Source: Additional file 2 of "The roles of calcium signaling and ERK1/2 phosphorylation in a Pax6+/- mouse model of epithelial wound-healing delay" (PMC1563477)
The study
The authors grow primary corneal epithelial cells from wild-type and Pax6+/- mice as monolayers, injure them mechanically, and compare wound healing and the early signalling responses, with and without drugs or altered media.

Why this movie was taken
It is part of the tests of which calcium source, outside or inside the cells, matters after a wound. Filmed here are wild-type (Pax6+/+) cells in a saline in which calcium chloride was replaced by 1 mM EGTA. Companion movies show a control culture and one treated with thapsigargin. Cells are loaded with Fluo-3, a dye that brightens as intracellular calcium rises; false colour runs from blue/violet (lowest) to red (highest). Single panel, 10x objective. The wound is made with a needle and is roughly circular, typically about 350 µm across; its position and time are not marked in the frames shown. The movie represents 2 min in 45 frames; the methods give 2 s intervals, so the exact frame spacing is unsure. No scale bar.

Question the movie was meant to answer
Without calcium in the medium, does intracellular calcium change after wounding, and if so, where and when?

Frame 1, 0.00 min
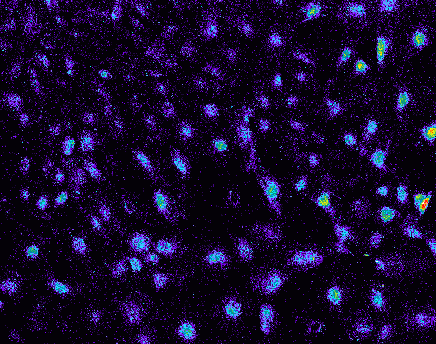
These mouse corneal epithelial cells form a monolayer that normally keeps cytosolic calcium near 100 nM, far below the millimolar level outside, by pumping it out across the plasma membrane and into the endoplasmic reticulum. In other epithelia, wounding raises calcium by two routes: influx through torn membranes or channels, and release from the reticulum when ATP spilled by damaged cells activates receptors that generate IP3. IP3 passing through gap junctions can also spread the signal. Here EGTA chelates external calcium and should nearly abolish influx, so a rise after wounding would point to internal stores. EGTA could also partly drain those stores and loosen cadherin junctions, so a weak response would not exclude them.

The population now looks mostly at rest: Fluo-3 is low in nearly all cells and strongest over the compact cell bodies, where cytoplasm and nucleus are thickest, while the thin spread margins barely register. A scattered minority is brighter, a few strongly so toward one side of the field. These may have higher calcium, but Fluo-3 is not ratiometric, so uneven dye loading, rounding or poor health could explain them. No wound margin or ring of responding cells is recognisable, so this is probably the pre-wound baseline.

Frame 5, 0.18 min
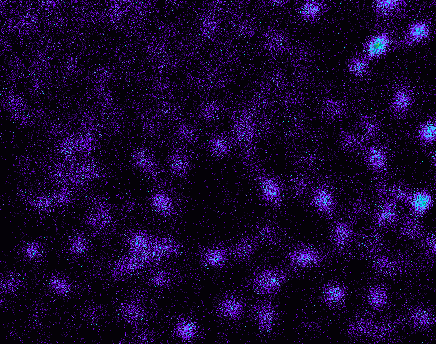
The cells held a steady resting state for the first 0.14 min: each kept nearly the same Fluo-3 level, bright minority included, with no oscillations or spreading signal. This suggests that extrusion and store uptake balance any leak in EGTA, and makes spontaneous calcium spiking an unlikely explanation for the bright cells.

By 0.18 min nearly every cell is suddenly dimmer and blurred, with thin processes lost. This is best read as defocus, not a synchronised fall in calcium, because pumps would not blur cell outlines. The needle pressing on the dish or layer probably caused it.

The needle has probably just injured the layer in the upper right. Two cells there have lost their signal completely, while cells elsewhere keep roughly a third of theirs through the blur, so defocus alone cannot hide them; they were probably torn away or emptied of dye. Two bright cells beside them have shifted by about half a cell width, one of them dimming less than its neighbours, which fits a layer pulled by the needle. No wave or ring of responding cells supports store release yet.

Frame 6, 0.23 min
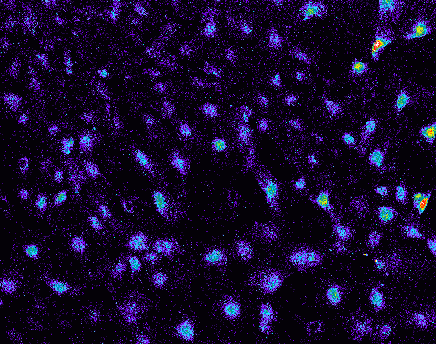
The needle has opened a wound in the upper right, yet the cells around it do not flare with calcium. As the layer comes back into focus, nearly every cell regains its earlier place, shape and Fluo-3 level, which supports the defocus reading of the previous dip. The exceptions lie around a new dark gap: two cells present at 0.14 min are gone, and two bright cells at its upper side have moved and been pulled into new shapes, one with a drawn-out tail.

The surviving cells at the margin are modestly brighter than before, by roughly a sixth to a half, while distant cells are unchanged. Some calcium may have been released from stores in these stretched or torn cells, but retraction also thickens a cell and concentrates its dye, so the rise is not proof. With EGTA outside, torn membranes cannot admit the flood of calcium that normal medium would supply, which probably explains why no saturated ring appears at the edge. No cell away from the gap has responded yet.

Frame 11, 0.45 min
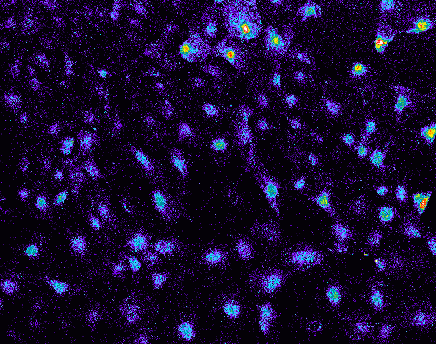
A small cluster of cells near the top of the field, set back to the left of the wound, has now raised its cytosolic calcium despite EGTA outside, which points to release from internal stores. After staying quiet through 0.32 min, two nearby cells brighten within one frame at 0.36 min, about 11 s after the injury, and stay bright. By 0.45 min two more follow, one on each side. The largest responder lights up across its spread cytoplasm, with its peak over the cell body. All four were dim at baseline and their neighbours stay sharp and unchanged, so refocusing cannot explain this. Torn membranes in EGTA should lose dye and calcium, not gain signal.

The response does not begin at the wound margin: cells between the first responders and the gap are still quiet when those two fire, and the fourth responder lies on the side nearer the gap. A diffusing signal, probably ATP, acting first on the most sensitive cells would fit, as would IP3 passing between neighbours. At least one cell within the cluster does not respond, perhaps because its store or receptors differ. Below the gap, one small, dim cell also brightens within a frame, well away from the cluster. The bright cells at the far right have not changed.

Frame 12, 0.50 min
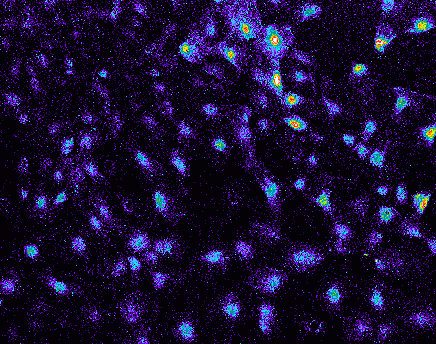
The calcium response is now spreading through the layer, away from the cluster near the top. Within one frame, three previously dim cells in a line below it rise to near the top of the Fluo-3 scale, while the cluster's right-hand member climbs further. With EGTA outside, such steep rises in sharp, intact-looking cells strengthen the case for store release, probably through IP3 receptors. All three rise within one sampling interval, so their order is unresolved.

The line runs alongside the wound's left margin rather than straight away from it, and the spread is selective: one cell beside the line rises modestly, while others, including one nearer the gap, stay dim. This could reflect gap-junction coupling along a chain, with a faint cytoplasmic process reaching toward the first new responder. Diffusing ATP acting on cells with unequal receptors or stores would also fit.

The largest early responder is already dimmer across its spread cytoplasm, perhaps the start of recovery as pumps clear calcium without influx to sustain it. The margin cells still show no flare.

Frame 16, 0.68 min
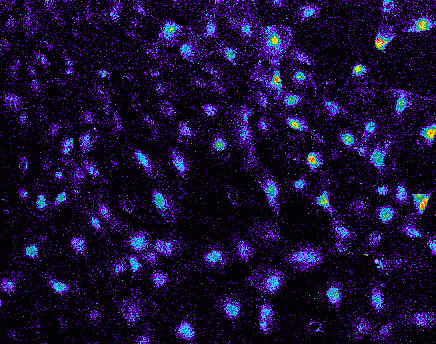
The first responders are now returning toward rest while calcium rises in new cells farther out, so the wave is brief in each cell and patchy across the layer. The largest early responder has lost most of its signal about 20 s after rising. The chain cells fall more gradually, and the brightest stays near its peak until 0.64 min. Neighbours keep their brightness and the recovering cells stay visible, so bleaching or dye loss is unlikely. Pumps are probably clearing a finite store release that influx cannot prolong in EGTA.

After a pause in obvious recruitment, two dim cells brighten strongly within one frame at 0.68 min: one beyond the lower end of the chain, another beyond the cluster's left side. A third, to the right, rises modestly. Such scattered recruitment, skipping quiet cells, favours diffusing ATP acting on unequally sensitive cells, though unseen gap-junction links remain possible. Most distant cells, and the bright ones at the far right, stay unchanged.

A bright cell at the upper left of the wound behaves differently: it never flared, and has now lost over a third of its signal. It is probably leaking dye through a torn membrane or pulling off the dish.

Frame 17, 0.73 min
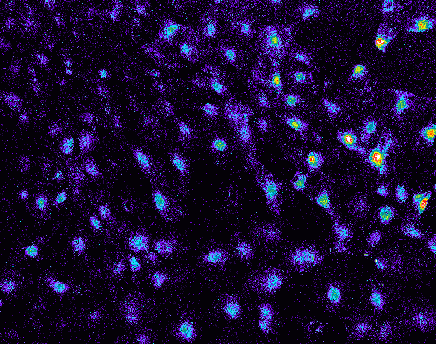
The calcium response is still moving outward, now below the wound and to the right of the chain. Two neighbouring cells, one of which had begun to rise a frame earlier, reach the top of the Fluo-3 scale, so their true peaks may be higher still. The signal strengthens over their cell bodies and along their processes. With EGTA outside, this again points to rapid store release. The small cell lying between them had fired on its own at 0.45 min and has mostly recovered, so a simple relay through it would need a delay of about 15 s; ATP reaching two sensitive cells together fits at least as well.

Weaker rises appear below the latest responder at the chain's lower end and in two dim patches below the original cluster, one of them the thin, spread cytoplasm at the upper end of a long, elongated cell. Recruitment on several sides favours a diffusing signal, probably ATP, over a single coupled line. A dim cell between the chain and the bright pair stays quiet, so sensitivity remains uneven.

Behind the front, the upper chain cell keeps dimming, consistent with calcium clearance. The left side of the layer remains at rest.

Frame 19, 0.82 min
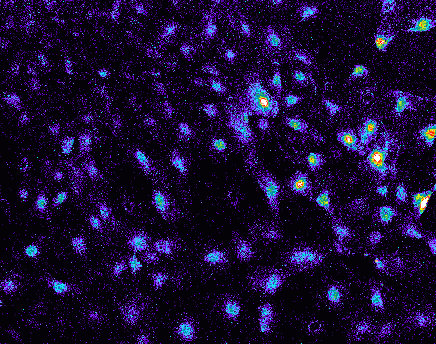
The calcium response is still advancing to the right and downward, but it is also filling in cells it had passed over. Just left of the chain, a nearly invisible cell brightens first across its spread cytoplasm at 0.77 min, then saturates over its cell body at 0.82 min. It responds while its chain neighbours are fading, so it probably crossed its IP3 threshold late because of lower receptor sensitivity or a weaker signal, rather than lying ahead of the front. Its spread cytoplasm leading its body suggests release began there and reached the nuclear region next, though cell thickness exaggerates the body signal.

Below the chain, the cell that had begun to rise reaches its peak within one frame and holds. A neighbour of the bright pair climbs over two frames. Farther right, a cell that was bright from the start also saturates, so a high resting signal does not keep a cell from releasing calcium.

The original cluster keeps recovering, and the left side stays at rest.

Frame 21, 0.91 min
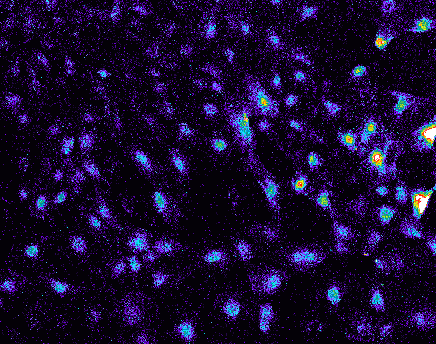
The response has reached a second already bright cell at the far right: it rises slightly at 0.86 min, then saturates across most of its body at 0.91 min. The bright cell below it, which had begun to respond by 0.82 min, saturates over a growing area, so calcium is probably still being released there. The bright cells at the wound margin behave differently: none of them fires, and several are slowly losing signal.

To the left of the chain, the late responder falls from saturation within about 5 s as the adjoining elongated cell brightens stepwise, most strongly at its upper end. That cell's spread cytoplasm had already risen at 0.73 min, before the late responder fired, so the order does not support simple transfer from one to the other. Both may have reached threshold separately for a shared signal such as ATP, with release in the elongated cell moving from thin cytoplasm to body over about 10 s. The rise stays in its body and upper end, and the cell beyond its long process does not respond.

The cluster, chain and bright pair mostly keep fading, as clearance outpaces release. The far left stays at rest.

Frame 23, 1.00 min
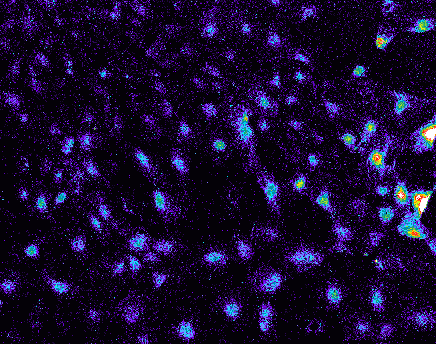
The calcium response is now spreading between close neighbours at the far right. Two dim cells bordering the lower bright cell creep upward at 0.91-0.95 min, then jump together at 1.00 min: one saturates over its body, while the other lights up across its spread cytoplasm and peaks at the side away from the bright cell. They follow that bright cell's saturation by about 10 s, and a slow rise before an abrupt step is what IP3 or ATP building to a threshold for rapid store release would produce. The off-side peak may mark thicker cytoplasm or a signal arriving from elsewhere. Two other nearby cells stay nearly quiet, so sensitivity still differs.

Leftward spread has stalled: the elongated cell is still raised but past its peak, and the cell beyond its process does not respond. The late responder beside it has lost most of its rise, and the bright pair and chain's lower cells keep fading, consistent with pumps clearing a finite release. The left side remains at rest.

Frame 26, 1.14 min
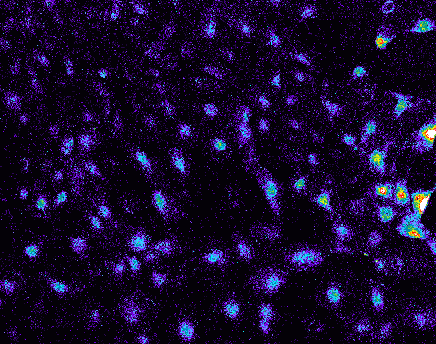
Calcium release is now confined almost entirely to the far-right group, where it recruits one more cell. A cell that was quiet at 1.00 min jumps to near the top of the Fluo-3 scale by 1.05 min, saturates over its centre at 1.09 min and stays high. It adjoins the cell that saturated one frame earlier, on the side facing back into the layer, so this step runs opposite to the general rightward advance. That order suggests local relay through gap junctions or ATP released by responders, though a late threshold crossing to the original signal remains possible. The cell just below stays nearly unchanged, probably because it is less sensitive or less coupled.

The neighbour that fired first is already declining, while the two originally bright cells at the far right remain saturated. They may be releasing longer or clearing more slowly, although heavy dye loading could hide a decline. Elsewhere, most earlier responders keep fading without new recruitment, consistent with pumps outpacing finite store release in EGTA. The left side remains at rest.

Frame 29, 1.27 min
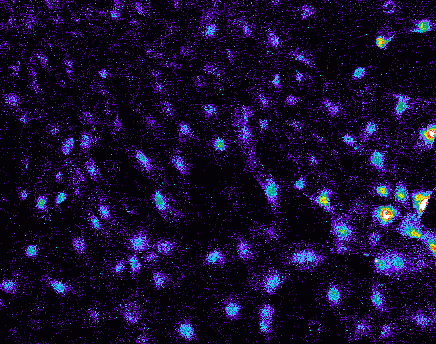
The calcium response is still moving downward through the far-right group, and it also recruits cells it had bypassed. The cell just below the last recruit creeps up slightly at 1.18-1.23 min, then saturates over its centre at 1.27 min while its two upper neighbours fade. My earlier idea that it was poorly sensitive or coupled now needs softening: it was able to respond, only late. The abrupt step after a delay fits IP3 or ATP building to a threshold that triggers regenerative store release. Farther inward, a cell that had stayed at its baseline all along has about doubled its signal over the same frames.

Lower down, a cell at the right edge, touching the spread responder, starts rising at 1.18 min and is strongly raised by 1.23 min. Two dim cells below then brighten across broad, thin cytoplasm, mostly at 1.27 min. This order suggests relay between neighbours, though diffusing ATP could produce it too.

The upper of the two originally bright far-right cells is losing saturated area, so clearance probably now exceeds release there; the lower stays saturated. The left side remains at rest.

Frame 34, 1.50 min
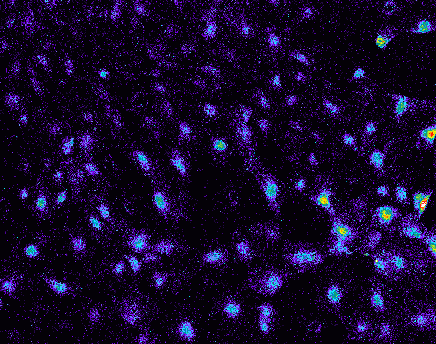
The calcium response is now dying down in the far-right group, with one last clear rise on the side facing back into the layer. There, the cell that had begun to rise by 1.27 min climbs further at 1.32 min, peaks over its body around 1.36-1.41 min and is falling by 1.50 min. Its lower lobe, or a small cell attached to it, brightens with it, and the neighbour above rises slightly. This is a first release, not a repeat: the cell held its baseline until about 1.14 min, and the earlier bright pair lies closer to the wound and only fades. Its rise over about 10 s is slower than the one-frame steps seen nearer the start, as expected if the triggering signal has weakened by the time it arrives.

The last recruit stays saturated until 1.36 min, then loses its peak over about 8 s. This decline, much slower than its abrupt rise, fits rapid store release followed by pump clearance. The spread responder and right-edge cell fade too, and even the lower bright far-right cell loses saturated area, so its store release is probably also ending.

The two broad cells below fade without passing the signal on, so downward spread has stalled. The left side remains at rest.

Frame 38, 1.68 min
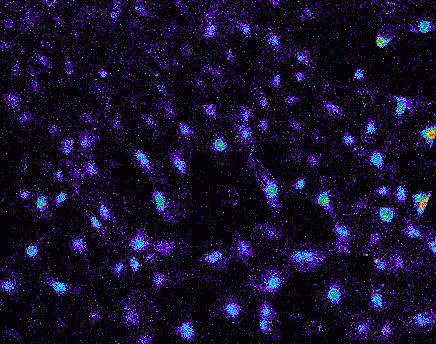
The calcium response has stopped spreading, and the remaining raised cells are returning toward rest. No new cell brightens over these 11 s, so the signal has probably fallen below the threshold for store release, or the remaining cells are insensitive or their stores are spent.

In the inward-lying pair, the lower cell and its attached lobe lose most of their excess Fluo-3 signal by 1.59 min and nearly all of it by 1.68 min. The upper member and the last recruit also come down close to their starting levels. The right-edge cell and the two broad cells below it dim too, while non-responders keep their level, which argues against bleaching or defocus.

The lower bright far-right cell has now lost nearly all its saturation. The upper one holds steady, probably near its bright starting level rather than still releasing calcium. With EGTA outside, all this fits transient release from finite stores, without influx to sustain it. The left side remains at rest.

At the wound margin, two bright cells have fallen far below their starting levels, to about a third or less. Clearance cannot go below rest, so they are more likely losing dye through unrepaired membranes; resealing normally needs calcium (PMC4814109).

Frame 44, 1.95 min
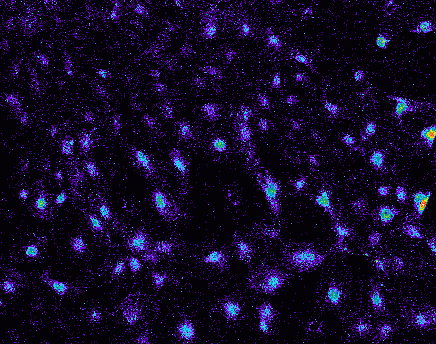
The layer has settled into a quiet state near baseline: no cell releases calcium again over these last 16 s, and no second wave follows. The inward-lying pair and the last recruit hold nearly steady, while the right-edge cell and the dim cells below it fade slightly at most, so clearance is nearly complete. Both originally bright far-right cells keep a small saturated core without further decline. This is probably their starting level, set by heavy dye loading or chronically high calcium, rather than continued release.

The lack of repeat spikes could mean that ATP and IP3 have decayed, or that stores cannot refill well with EGTA outside; this movie cannot separate these. Overall, calcium rose briefly and patchily without needing external calcium, which points to internal stores. The response began beside the wound, passed along its left and lower sides, and ended in the lower right; the far left never responded.

The wound itself has not closed. Several margin cells keep losing dye, and two at its lower side have crept away from the gap, so the margin is still retracting.

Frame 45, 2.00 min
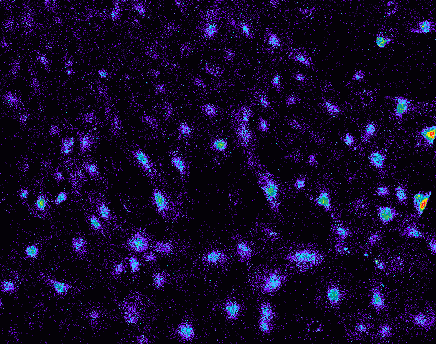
The layer stays at rest to the end of the movie. No cell raises its calcium in this last step, and the small differences in Fluo-3, including in the broad cells of the lower right, are no larger than frame-to-frame noise. The two bright far-right cells keep their small saturated cores, which fits a steady starting level better than continuing release.

Away from the wound, cells that fired and cells that never did both keep their shape and dye, so the responders appear to have survived their calcium rise with membranes intact. Several cells at the margin have not fared as well: three have lost most of their signal, which suggests leaking membranes or detachment. In the responders, pumping and any remaining leak are probably back in balance, although stores may be only partly refilled with EGTA outside. A sustained calcium plateau, which in many cells depends on influx, is not evident here. Whether EGTA shortened or weakened the response can be judged only against the control culture, and store dependence against the thapsigargin one.

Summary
These corneal epithelial cells keep cytosolic calcium low by pumping it out and into stores. With EGTA outside, a strong rise should come mainly from stores. The layer was steady until 0.14 min; at 0.18 min needle contact blurred it and opened a wound in the upper right, where two cells are lost and others are displaced. The margin cells brightened only modestly. Calcium first rose at 0.36 min in cells set back to the left of the wound, passed down a chain at 0.50 min, reached cells below the wound and at the far right by 0.73-0.91 min, and the lower right by 1.27 min. Most cells rose within seconds and recovered more slowly, fitting IP3-driven release followed by pumping. Recruitment ended around 1.4 min. Most responders were near baseline by 2.00 min, and the far left never responded.

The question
Yes: calcium rose without calcium in the medium, but late, in few cells and not as a flare at the wound edge. The first strong responses came about 11 s after injury, in cells back from the margin, and then travelled mainly around the left and lower sides of the wound as brief, patchy steps. In the control movie, margin cells saturate in the first frame that shows the wound and the wave crosses most of the layer; about 85% of the field brightens strongly at some time, against about 6% here. In the thapsigargin movie the margin saturates at once, but the signal spreads only about a quarter as far as in the control in half a minute. Together these suggest that external calcium feeds the edge flare and stores carry the spread. Wounds and cultures differ between movies, so the sizes are a rough comparison. In mouse corneal epithelial cells injured by laser, calcium-free medium likewise left the spread intact and thapsigargin in that medium nearly abolished it (PMC11023258).

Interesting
1. Several margin cells fade progressively to 2.00 min, three losing most of their starting signal, while distant non-responders hold theirs, and two lower-margin cells creep away from the gap. They may be leaking dye through unrepaired membranes, since resealing depends on calcium (PMC4814109). I am moderately unsure, because detachment could contribute. Adding propidium iodide and restoring calcium would test this.

2. Bypassed cells fire late, such as the one beside the fading chain at 0.82 min, and its elongated neighbour begins in thin cytoplasm even before it. This favours unequal thresholds to a shared signal over simple relay, but the mechanism is not shown. ATP is the usual candidate, yet apyrase and a gap-junction blocker did not reduce the wave in laser-injured mouse corneal epithelial cells (PMC11023258). Repeating both here, then adding uniform ATP or caged IP3, would separate these.

3. The response stops before the far left and much of the bottom, although those cells keep their dye. The triggering signal may fall below threshold, or EGTA may have drained stores or weakened coupling. The control wave goes much farther, so the limit is probably an effect of EGTA, but its cause is uncertain. Adding ATP or ionomycin in EGTA would test signal range and store content.

